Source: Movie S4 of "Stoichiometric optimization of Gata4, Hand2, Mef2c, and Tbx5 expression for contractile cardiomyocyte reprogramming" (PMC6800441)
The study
The authors use retroviruses to make mouse embryonic fibroblasts express the cardiac transcription factors Gata4 (G), Hand2 (H), Mef2c (M) and Tbx5 (T), aiming to turn them into cardiomyocyte-like cells. They compare vectors carrying the genes in different orders, which is meant to change the relative protein levels.

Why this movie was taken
It is one of six calcium movies (S1-S6), one per vector or vector mix. Here the fibroblasts received a single vector with the order M-H-G-T and were filmed live at day 18 after transduction. They come from αMHC-Cre: Rosa26-GCaMP3 mice, so the calcium indicator GCaMP3 (green, brighter when calcium rises) is made only once the cardiac αMHC promoter has been active. Single green channel, one field, epifluorescence microscope, so out-of-focus light is expected. 40 frames; the frame interval, scale and objective for this movie are not stated.

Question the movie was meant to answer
Does the GCaMP3 signal change over time in cells given this vector, and if so, in which cells and in what pattern?

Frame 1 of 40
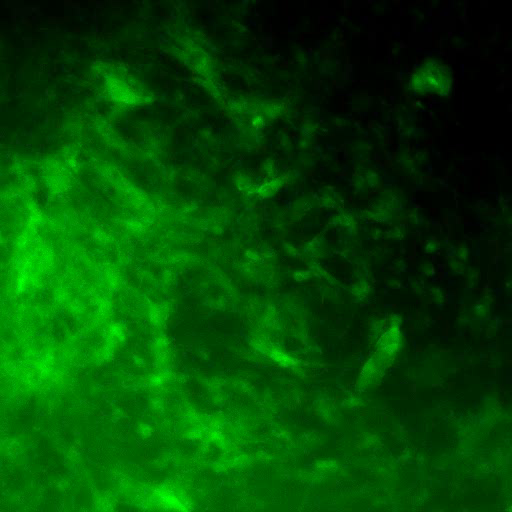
These mouse embryonic fibroblasts have carried Mef2c, Hand2, Gata4 and Tbx5 from one vector for 18 days, and many have at some point switched on the cardiac αMHC promoter. That activity makes Cre, which permanently unlocks GCaMP3 at Rosa26, so a glowing cell records a past cardiac step, not proof of a finished cardiomyocyte.

In a working cardiomyocyte, depolarisation opens L-type calcium channels, and the entering calcium triggers ryanodine receptors to empty the sarcoplasmic reticulum. SERCA and the sodium-calcium exchanger then clear it, giving a rapid rise and slower fall that drives contraction. The movie asks whether cells given this gene order have built enough of that machinery to cycle calcium, and whether they do so singly or together, as gap-junction coupling would allow.

At this moment GCaMP3-positive cells form a dense, overlapping mat, thinning to scattered cells at its margin, including a broad elongated cell and an isolated compact one. Their shapes vary from spindle-like to polygonal, and no sarcomere striations can be made out. Brightness also differs between cells, but one frame cannot separate calcium level from indicator amount, cell thickness or out-of-focus light in the mat. Whether any cell is resting or mid-transient must come from later frames.

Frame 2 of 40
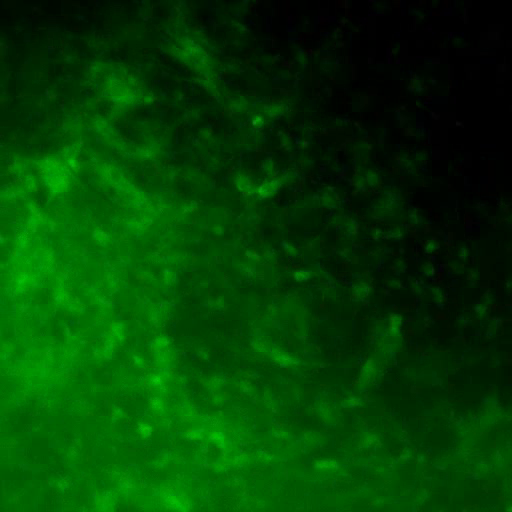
Calcium is falling in many of these cells at once, so frame 1 had caught them with calcium raised. GCaMP3 signal in the isolated compact cell at the margin drops almost to background, the broad elongated cell dims strongly, and much of the dense mat fades. Many small neighbouring cells barely change and one patch at the mat's upper edge stays bright, so dimmer illumination or bleaching cannot explain the selective loss.

The likely cause is the recovery phase of a calcium transient, with SERCA returning calcium to the sarcoplasmic reticulum and the sodium-calcium exchanger expelling it, though neither is measured here. The compact cell's near-disappearance suggests its earlier brightness was mostly calcium, not indicator amount. The steady cells carry the reporter but are not cycling over this interval.

Separated cells fell together, which could reflect electrical coupling, perhaps through cells lacking GCaMP3, or coincidence. Repeated, time-locked rises would favour coupling.

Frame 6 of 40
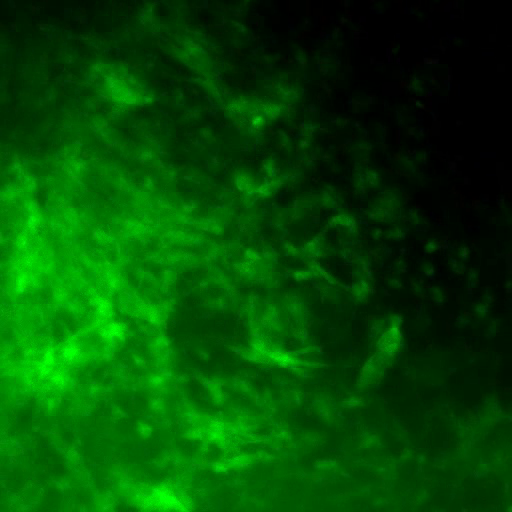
Calcium cycles repeatedly in these cells, with one rhythm shared by many and other cells out of step with it. GCaMP3 signal in the broad elongated cell, the basket-like cluster beside it, the thin branching cells toward the margin and cells at the mat's lower edge rises at frame 3, falls through frames 4 and 5, and rises again at frame 6, when much of the mat lights up more strongly. Repeated rise and recovery suggests that these cells release and clear calcium spontaneously, probably through sarcoplasmic reticulum cycling, though other calcium oscillations are possible and no clear contraction is visible. Because separated cells keep rising together, electrical coupling becomes more plausible.

Other cells keep separate time. One mat cell flares only at frame 4, and an oval cell below the deep mat at 3 and 4. The compact margin cell brightens weakly at frames 3 and 5 but is dim at 6, which weakens the idea that it is coupled to the elongated cell. A spindle cell in the upper mat, bright at 1 and 2, dims at 3 and 4 and brightens again at 5. This fits a partly coupled group beside independent pacemakers; sampling is too coarse to give beat rates. Many small marginal cells remain steady.

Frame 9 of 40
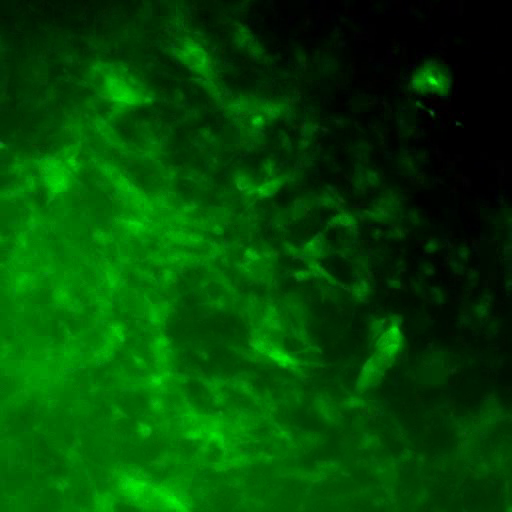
Two patterns now run side by side: a widely spread group of cells keeps calcium raised, while the deep mat recovers part by part. GCaMP3 signal in the broad elongated cell, basket-like cluster, thin branching cells, lower mat and lower-edge cells stays raised from frame 6 to frame 9, although these cells lie apart, which extends the timing they shared at 3 and 6. That means either a prolonged calcium elevation or faster beats caught at similar phases. The deep mat fades first in its lower part from frame 7. Its outer edge holds until frame 8, then drops sharply by frame 9, so neighbouring cells there did not share one recovery. A cell at the mat's upper margin brightens at 8 and the upper-mat spindle cell flares at 9, which rules out a general loss of light.

The compact margin cell is raised at 7, almost dark at 8 and brightest at 9, continuing its alternate-frame pattern. That suggests regular spontaneous cycling, though the true beat could be faster than the sampling. Its pattern does not match the elongated cell's, which further weakens coupling between those two. A loosely shared group with independent pacemakers beside it now fits best.

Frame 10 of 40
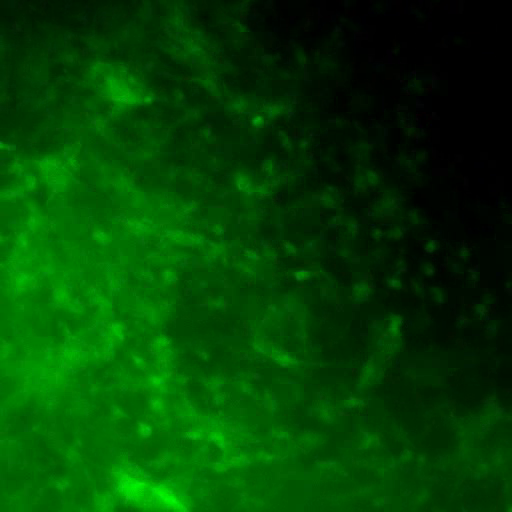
Calcium falls in many separate cells within this one interval, the broadest shared recovery since frame 2. GCaMP3 signal drops sharply in the broad elongated cell, the basket-like cluster and the upper-mat spindle that had just flared. The thin, branching cells between the mat and margin almost vanish, so most of their brightness at frame 9 was calcium. The lower-edge cell stays bright and most small marginal cells hold steady, so this is not a loss of light.

The elongated cell's fall shows that its raised signal from 6 to 9 was reversible, arguing against permanent calcium overload. Clearance probably relies on SERCA and the sodium-calcium exchanger. The compact margin cell goes dark again, extending its alternation to frame 10.

The elongated cell, basket and branching cells also fell together at 2 and 4 and rose together at 3 and 6. So many matched turns are hard to put down to chance, so a common rhythm, perhaps carried partly through unlabelled cells, fits them better. The spindle, on different timing until now, may only coincide, and the lower-edge cell's failure to recover shows that the sharing is incomplete.

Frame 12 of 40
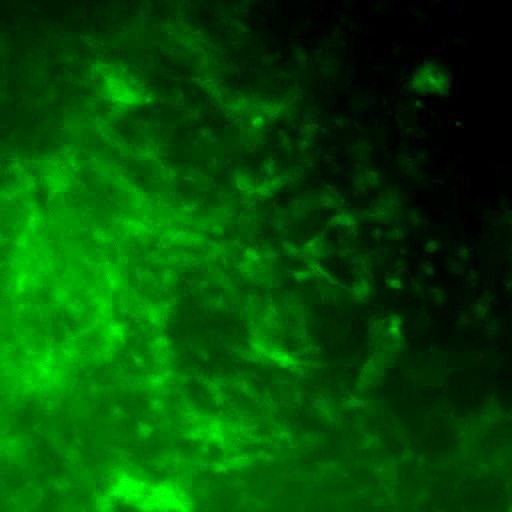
Many cells start a new calcium rise, and they join it in stages. GCaMP3 signal climbs first, at frame 11, in the basket-like cluster, the lower part of the deep mat and, faintly, the thin branching cells. By frame 12 it has risen across most of the mat, in the compact margin cell and, modestly, in the broad elongated cell. Most small marginal cells barely change, so stronger illumination is unlikely. The stores emptied by the last transient have probably refilled enough to release again.

A broad fall followed by a broad rise again points to shared timing, perhaps through coupling. Other cells do not follow it: the upper patch dips at 11 and recovers at 12, a diffuse cell beside the elongated one brightens only at 11, and the lower-edge cell, which never recovered at 10, keeps climbing.

One small marginal cell beyond the elongated cell's tip, dim until now apart from a slight rise, brightens abruptly at 11 and stays bright at 12. Its neighbours stay steady, so it has probably begun a calcium rise of its own.

I called the compact cell's alternation regular, but it is barely raised at 11 and bright at 12, so its rhythm is irregular or is drifting against the sampling.

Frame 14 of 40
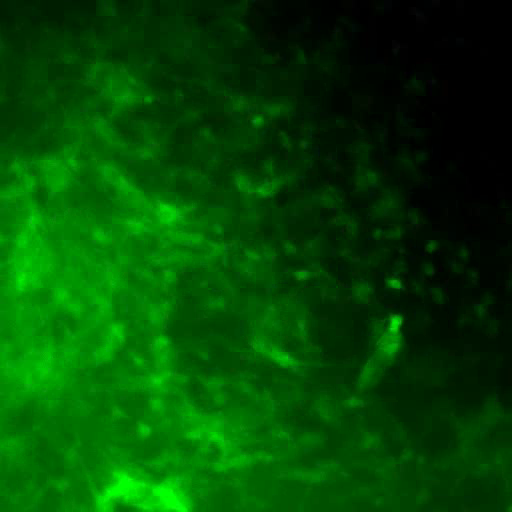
The shared calcium rise peaks at frame 13, then many of these cells recover within one interval. GCaMP3 signal in the mat, basket-like cluster and an upper-mat spindle cell strengthens to 13 and falls sharply by 14, when the thin branching cells almost disappear again. The basket and branching cells thus repeat the joint fall of frames 9 to 10, which strengthens the case for local coupling.

Others recover differently. The broad elongated cell rises with the group at 13, but at 14 its body only begins to fall and its upper part stays raised. The lower-edge cell, raised since 9, peaks at 13 and barely falls. The compact margin cell recovers a frame early, and a mat cell that flared at 4 stands out again at 14, so separate pacemaking persists. A small body at the elongated cell's upper tip flares at 13 and stays bright at 14, while the small marginal cell beyond it remains raised, so these two hold calcium longer than the mat.

The basket builds over several frames but clears mostly in one, unlike the fast rise and slower decay of a typical cardiac transient. Undersampled beats or slower calcium oscillations could both produce this.

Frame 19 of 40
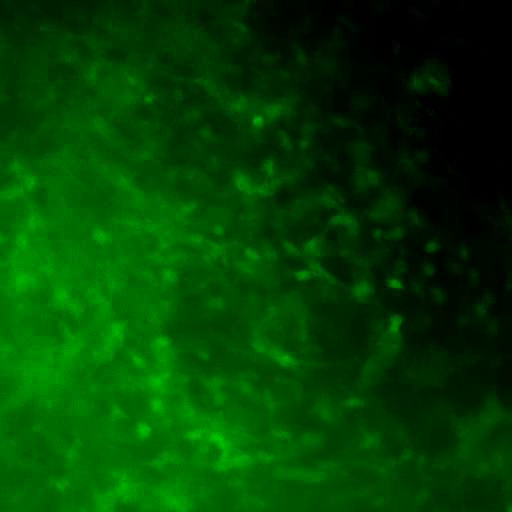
Calcium now cycles mostly cell by cell, with no broad mat rise like that of frames 11 to 13. The lower-edge cell ends its long elevation: most of its GCaMP3 signal drops between 14 and 15, and a small bright part fades over the next frames. The broad elongated cell's body fades from 14 while its upper part holds until 15 and drops at 16. These different recoveries suggest that clearance varies between and perhaps within cells, though the upper part could be an overlapping cell.

Other cells fire while these recover. The upper-mat spindle cell is raised from 15 to 17, so its flares at 5, 9, 13 and now come roughly every four frames, a rhythm of its own. The compact margin cell flares at 16 and is only weakly raised at 18 and 19. An oval cell below the deep mat is raised from 16 to 18. A deep-mat cell brightens at 17, peaks at 18 and clears by 19, when the upper patch and much of the mat also dim.

The body at the elongated cell's tip decays slowly through 19 and the small marginal cell stays raised, unlike the brief transients elsewhere. At 19 the thin branching cells rise modestly while the basket-like cluster stays low, so their shared timing is not a fixed link.

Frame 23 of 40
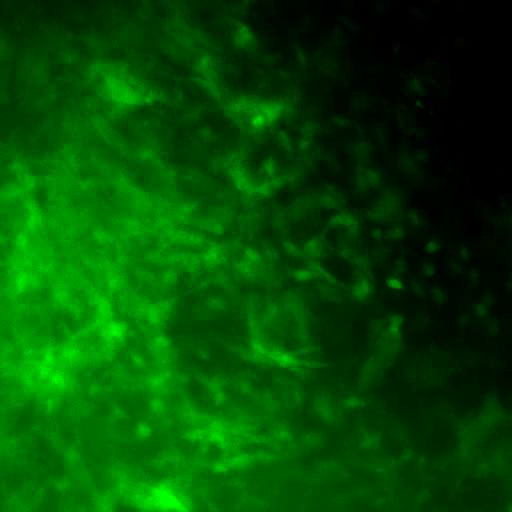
Many mat cells raise calcium together again at frame 23, so the cell-by-cell cycling of the last frames was a phase and not a lasting loss of shared timing. Individual cells act first: the upper-mat spindle cell flares at frame 20 and fades through 21 and 22, and a mid-mat spindle cell rises at 21 and 22, before its neighbours join at 23. The lower-edge cell begins brightening at 22, then GCaMP3 signal climbs across the deep mat, upper patch, basket-like cluster and thin branching cells within one interval. Most small marginal cells stay steady, so brighter illumination is unlikely; the one raised since 11 remains so.

This rise is more abrupt than the staged one at 11 to 13. Local coupling, with early cells perhaps recruiting neighbours, could explain it. The broad elongated cell, which joined the shared rises at 3, 6 and 13, stays low throughout, so its link to the mat is intermittent. The compact margin cell is dark at 20 and 21, flares at 22 and clears as the mat rises, so it again keeps its own time.

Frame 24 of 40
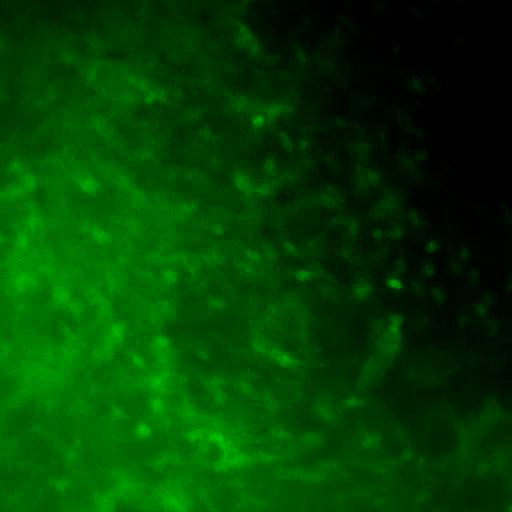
Calcium falls across most of the mat within one interval, so the shared rise of frame 23 was brief. GCaMP3 signal drops sharply in the deep mat, upper patch, lower-edge cell, basket-like cluster and thin branching cells, while small marginal cells hold steady, so calcium recovery and not a loss of light explains it. Small rounded cells in the mat now stand out, probably because they carry steady indicator that their active neighbours had masked, though one in the upper deep mat may be brightening itself.

A rise and fall of about one interval each looks more like a discrete transient than the staged build-up at 11 to 13, with fast clearance probably by SERCA and the sodium-calcium exchanger. The basket and branching cells again recover together, as at 10 and 14, which restores some weight to intermittent local coupling. The broad elongated cell stays low, and a curved cell in the lower mat remains raised, so the sharing is incomplete.

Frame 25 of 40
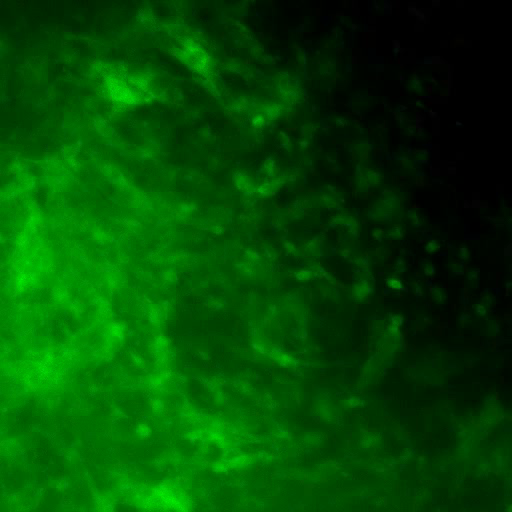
Some of the mat cells raise calcium again one interval after the joint recovery, but this time only a subset takes part. GCaMP3 signal jumps in the upper patch, an upper-mat spindle cell with a long process, the lower-edge cell and parts of the deep mat, while small marginal cells hold steady. The patch and lower-edge cell were also active at 23, so they have probably refilled their stores and released again quickly, although beats between frames could be missed.

The basket-like cluster stays low as the thin branching cells rise faintly, repeating their separation at 19 and again weakening a fixed link between them. The broad elongated cell also stays low. Partial re-firing fits pacemaking cells or small groups whose timing coincides only at times, better than one wave through a fully coupled sheet.

The small cell in the upper deep mat that stood out at 24 has now faded, which supports a brief calcium rise of its own over mere unmasking.

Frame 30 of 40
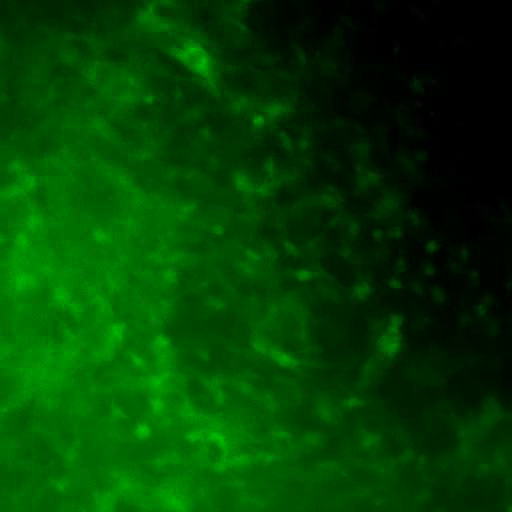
Calcium release returns to a cell-by-cell pattern, with the active cells changing from frame to frame and no mat-wide rise. GCaMP3 signal in the upper patch falls at frame 26, rises at 27 and fades again. A mid-mat cell flares at 26, and a small spindle cell beside it flares at 27 as the first declines, which could be local spread or two independent cells. Part of the lower deep mat and a cell at the mat's upper outer side peak at 28 and clear by 29, while a cell at the mat's far upper margin, quiet until now, rises at 27, peaks at 28 and fades by 30. The lower-edge cell holds from 25 through 28 before recovering.

The compact margin cell flares at 26 and 29 and is dark between; with 16 and 22 these flares suggest a fairly regular beat of three to four frames. At 30 much of the mat is low while the upper-mat spindle cell fires again. The small marginal cell raised since 11 fades steadily as its neighbours hold, so its calcium elevation was long but probably reversible.

The broad elongated cell, low since 16, rises modestly at 27. At 30 only its upper part brightens, the part that outlasted the body at 15. This could be a local release, a calcium wave caught partway, or a separate overlapping cell.

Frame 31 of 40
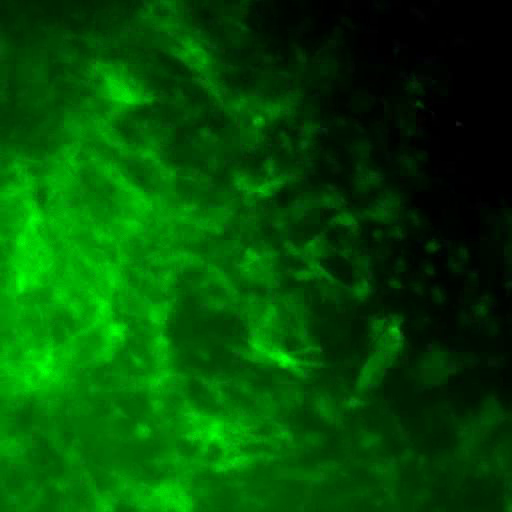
Many cells across the mat raise calcium within this one interval, a broader and stronger shared rise than that of frame 23. GCaMP3 signal jumps in the deep mat, a broad upper-mat cell, the lower mat and the lower-edge cell, while most small marginal cells hold steady, so stronger illumination is unlikely. The basket-like cluster and thin branching cells rise together again, as at 3, 6, 12 and 23. That repetition makes chance overlap a poor explanation, so coupling or another common drive is more likely. The upper-mat spindle cell, already active at 30, stays about as bright while its neighbours light up, so it may have recruited them or, more simply, kept its own time.

The broad elongated cell now brightens along its body, where only its upper part was raised before. A calcium wave spreading from store to store, slower than the nearly uniform release of a mature cardiomyocyte, could do this. The upper part has also been raised largely alone before, at 15, so a separate cell overlapping there, with the body joining the mat's rise, fits at least as well. Either way the body's rise with the mat restores its link to the shared rhythm after its absence at 23.

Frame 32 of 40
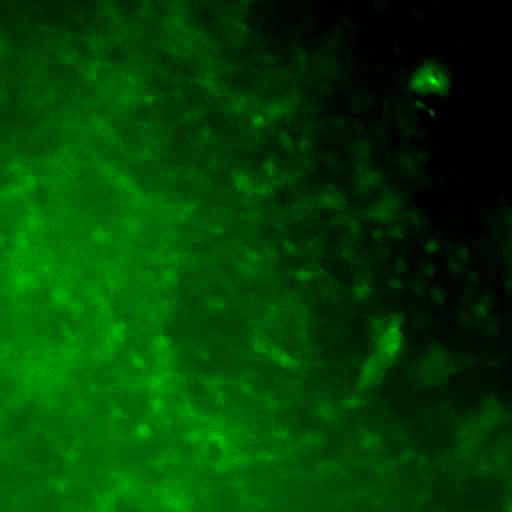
Calcium falls across the mat within one interval, so the shared rise of frame 31 was as brief as the one at 23 to 24. GCaMP3 signal drops in the deep mat, the broad upper-mat cell, the lower mat and the lower-edge cell, while most small marginal cells hold steady, so the cells are clearing calcium, probably through SERCA and the sodium-calcium exchanger. The basket-like cluster dims as the thin branching cells almost disappear, a joint recovery seen before at 10, 14 and 24, which again favours coupling without proving it.

Two cells do not follow. The compact margin cell flares strongly, three frames after its last flare and having been dark while the mat was active, so it keeps its own beat. The broad elongated cell stays raised, its upper part slightly brighter. If a wave entered from that end, calcium has not cleared behind it, so a travelling pulse now looks less likely than a slower recovery, or a second release caught at this frame. It rose with the mat but did not fall with it, so it shares the mat's trigger better than its recovery.

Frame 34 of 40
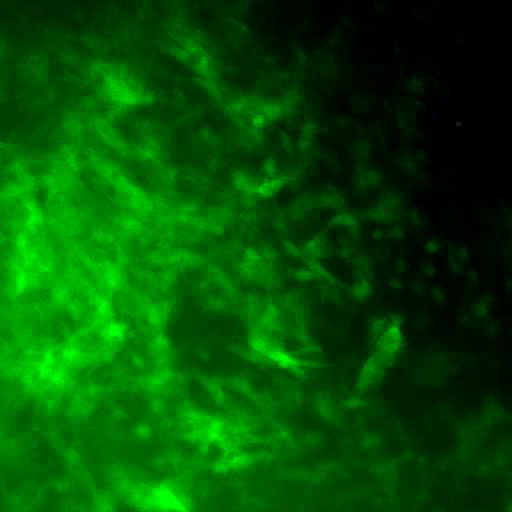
Calcium rises across most of the mat again, only three frames after the shared rise at 31, so these broad events recur irregularly. At frame 33 most of the mat is still low, with slight brightening in the lower-edge cell and part of the deep mat. GCaMP3 signal then jumps by 34 in the deep mat, upper patch, upper-mat spindle cell, lower mat and lower-edge cell, while most small marginal cells hold steady. The basket-like cluster and thin branching cells rise together once more, adding weight to coupling, although the sampling could hide the order in which cells fire.

The broad elongated cell fades to its low level at 33, then brightens along its length with the mat at 34. It therefore cleared its calcium fully and released again. Having joined the shared rises at 3, 6, 13, 31 and now 34, it probably responds to the same drive as the mat, but its absence at 23 and slower recovery at 32 show that it is not locked in step. The compact margin cell is dark at 33 and 34, still apparently pacing itself.

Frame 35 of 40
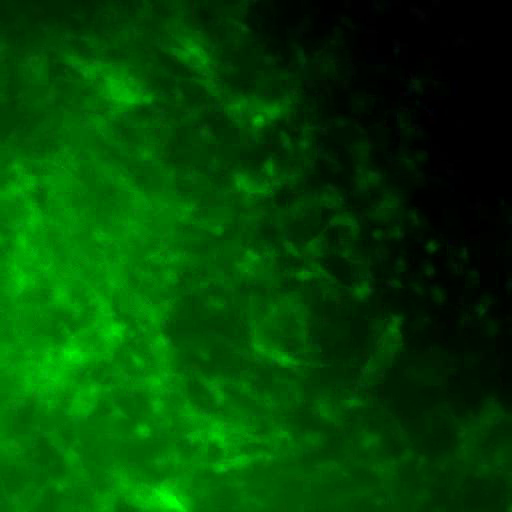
Calcium is recovering across much of the mat, so the shared rise at 34 has also begun to reverse within one interval. GCaMP3 signal falls most in the outer and middle deep mat, where individual spindle cells lose their contrast. It falls only partly in the lower deep mat and little in the lower-edge cell. Most small marginal cells hold steady, so the cells are probably clearing calcium through SERCA and the sodium-calcium exchanger. The uneven fall suggests different release times or clearance rates.

The basket-like cluster dims strongly and the thin branching cells more modestly. The broad elongated cell now falls with them, whereas it lagged at 32. Sharing both the rise and the fall strengthens its link to the group.

The upper-mat spindle cell stays as bright as at 34, keeping its separate timing. The upper patch also stays bright, and a neighbouring strand on its outer side brightens as the mat recovers. This could be calcium spreading into a process or neighbour, or a separate cell firing.

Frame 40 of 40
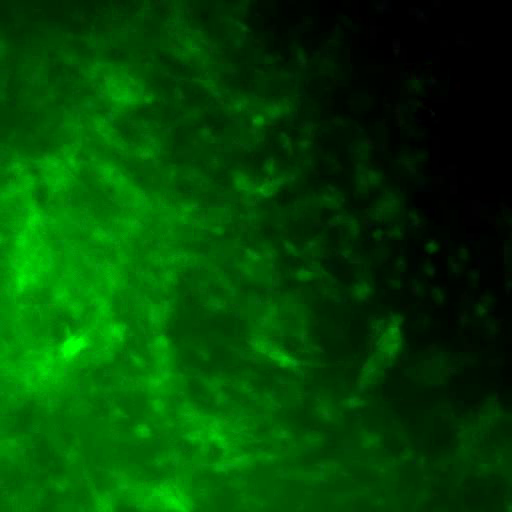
The cells end the movie cycling on mixed clocks. GCaMP3 signal along the outer deep mat rises at frames 36, 38 and 40 and falls at 37 and 39, while most small marginal cells hold steady. Those cells therefore appear to release and clear calcium repeatedly, though sampling could disguise a faster beat. One lower deep-mat cell instead brightens at 39, as its neighbours recover, and peaks at 40, so release can start in a single cell.

The strand beside the upper patch brightens further with the patch at 36, and both fade at 37. The patch rises again at 38 without it, so the strand is either a separate cell or a process that calcium reaches only sometimes. At 39 the upper-mat spindle cell flares as the patch dims, on its own beat of about four frames. The broad elongated cell's body rises with the mat at 38, falls at 39 and partly rises at 40, while its upper part stays raised throughout. Body and upper part thus behave separately again, as an overlapping cell would explain. The compact margin cell fires at 36 and 39, still alone.

Overall, many M-H-G-T cells cycle calcium spontaneously. A large group repeatedly shares its rises, while some cells keep their own beat, so the field never acts as one synchronous sheet. That suggests partial cardiac calcium handling with incomplete coupling; contraction is not demonstrated.

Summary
These fibroblasts, 18 days after receiving M-H-G-T, include many cells that once activated αMHC-Cre and so carry GCaMP3 permanently. Many repeatedly raise and clear cytosolic calcium, probably by releasing it from the sarcoplasmic reticulum and removing it through SERCA and the sodium-calcium exchanger, though no channel or pump was tested here.

Much of the dense mat starts with calcium raised at frame 1 and recovers at 2. Broad rises follow at 6, 11 to 13, 23, 31 and 34, with broad falls at 10, 14, 24, 32 and, less evenly, 35. The basket-like cluster, thin branching cells and lower mat join these rises repeatedly; the broad elongated cell joins most but misses 23. Between them, especially at 14 to 19 and 26 to 30, single cells or small groups fire at different times. The compact margin cell and the upper-mat spindle cell keep their own beats, about every 3.3 frames (from 9) and 4.2 frames as sampled. One small marginal cell instead holds calcium high from 11 to about 26 and then fades. The system thus combines a shared rhythm with independent pacemakers.

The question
The movie clearly answers that GCaMP3 signal changes over time, and largely answers in which cells and in what pattern. Mat cells, the lower-edge cells, the basket-like cluster, the thin branching cells, the broad elongated cell and the compact margin cell all rise and fall, while many small marginal cells show only a slow decline, probably bleaching. Frames 1 to 2, 9 to 10, 23 to 24 and 31 to 34 show this best. Rises coincide across the mat and nearby cells far more than when the same traces are shifted in time, and this holds after local background is removed, so neither chance nor stray light explains most of it. It never includes every cell. Unknown frame interval and probable undersampling prevent true beat rates, transient shapes or firing order. Contraction and the cause of the sharing are not shown, and one field cannot rank this vector against others.

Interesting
First, a spread-out group shares rises while the compact and spindle cells do not. This could mean gap-junction coupling, perhaps through unlabelled cells, or another common drive. I am confident of the pattern and unsure of the cause. In other work, cardiac reprogramming of mouse embryonic fibroblasts with the same four factors plus microRNAs and a TGF-β-pathway or ROCK inhibitor gave cells with connexin 43 along their edges (PMC4579788), and a related mix gave groups beating synchronously at day 18 (PMC3935923). Faster imaging, then gap-junction block and connexin 43 staining, would test it here.

Second, the broad elongated cell's upper part is raised with little or no signal in its body at 15, 30 and 39, while the body follows the shared rises. A separate overlapping cell is the simpler reading; local release or a slow calcium wave, as immature cells can show, is possible. Confidence is low. Confocal line scans with ryanodine-receptor or IP3-receptor block would help.

Third, many small marginal cells carry nearly steady GCaMP3 signal, and one, with a small body at the elongated cell's tip, shows a long elevation with slow decay. The steady ones may have passed the αMHC step without gaining or keeping calcium cycling; only a fraction of αMHC-reporter cells were calcium-active in earlier work (PMC3935923). The slow ones may be stressed or use a non-cardiac calcium pathway. The patterns are clear, the explanations uncertain; dim autofluorescence is possible for the steady cells. Electrical pacing, caffeine, and staining for GCaMP3, current αMHC and calcium-handling proteins would separate these.

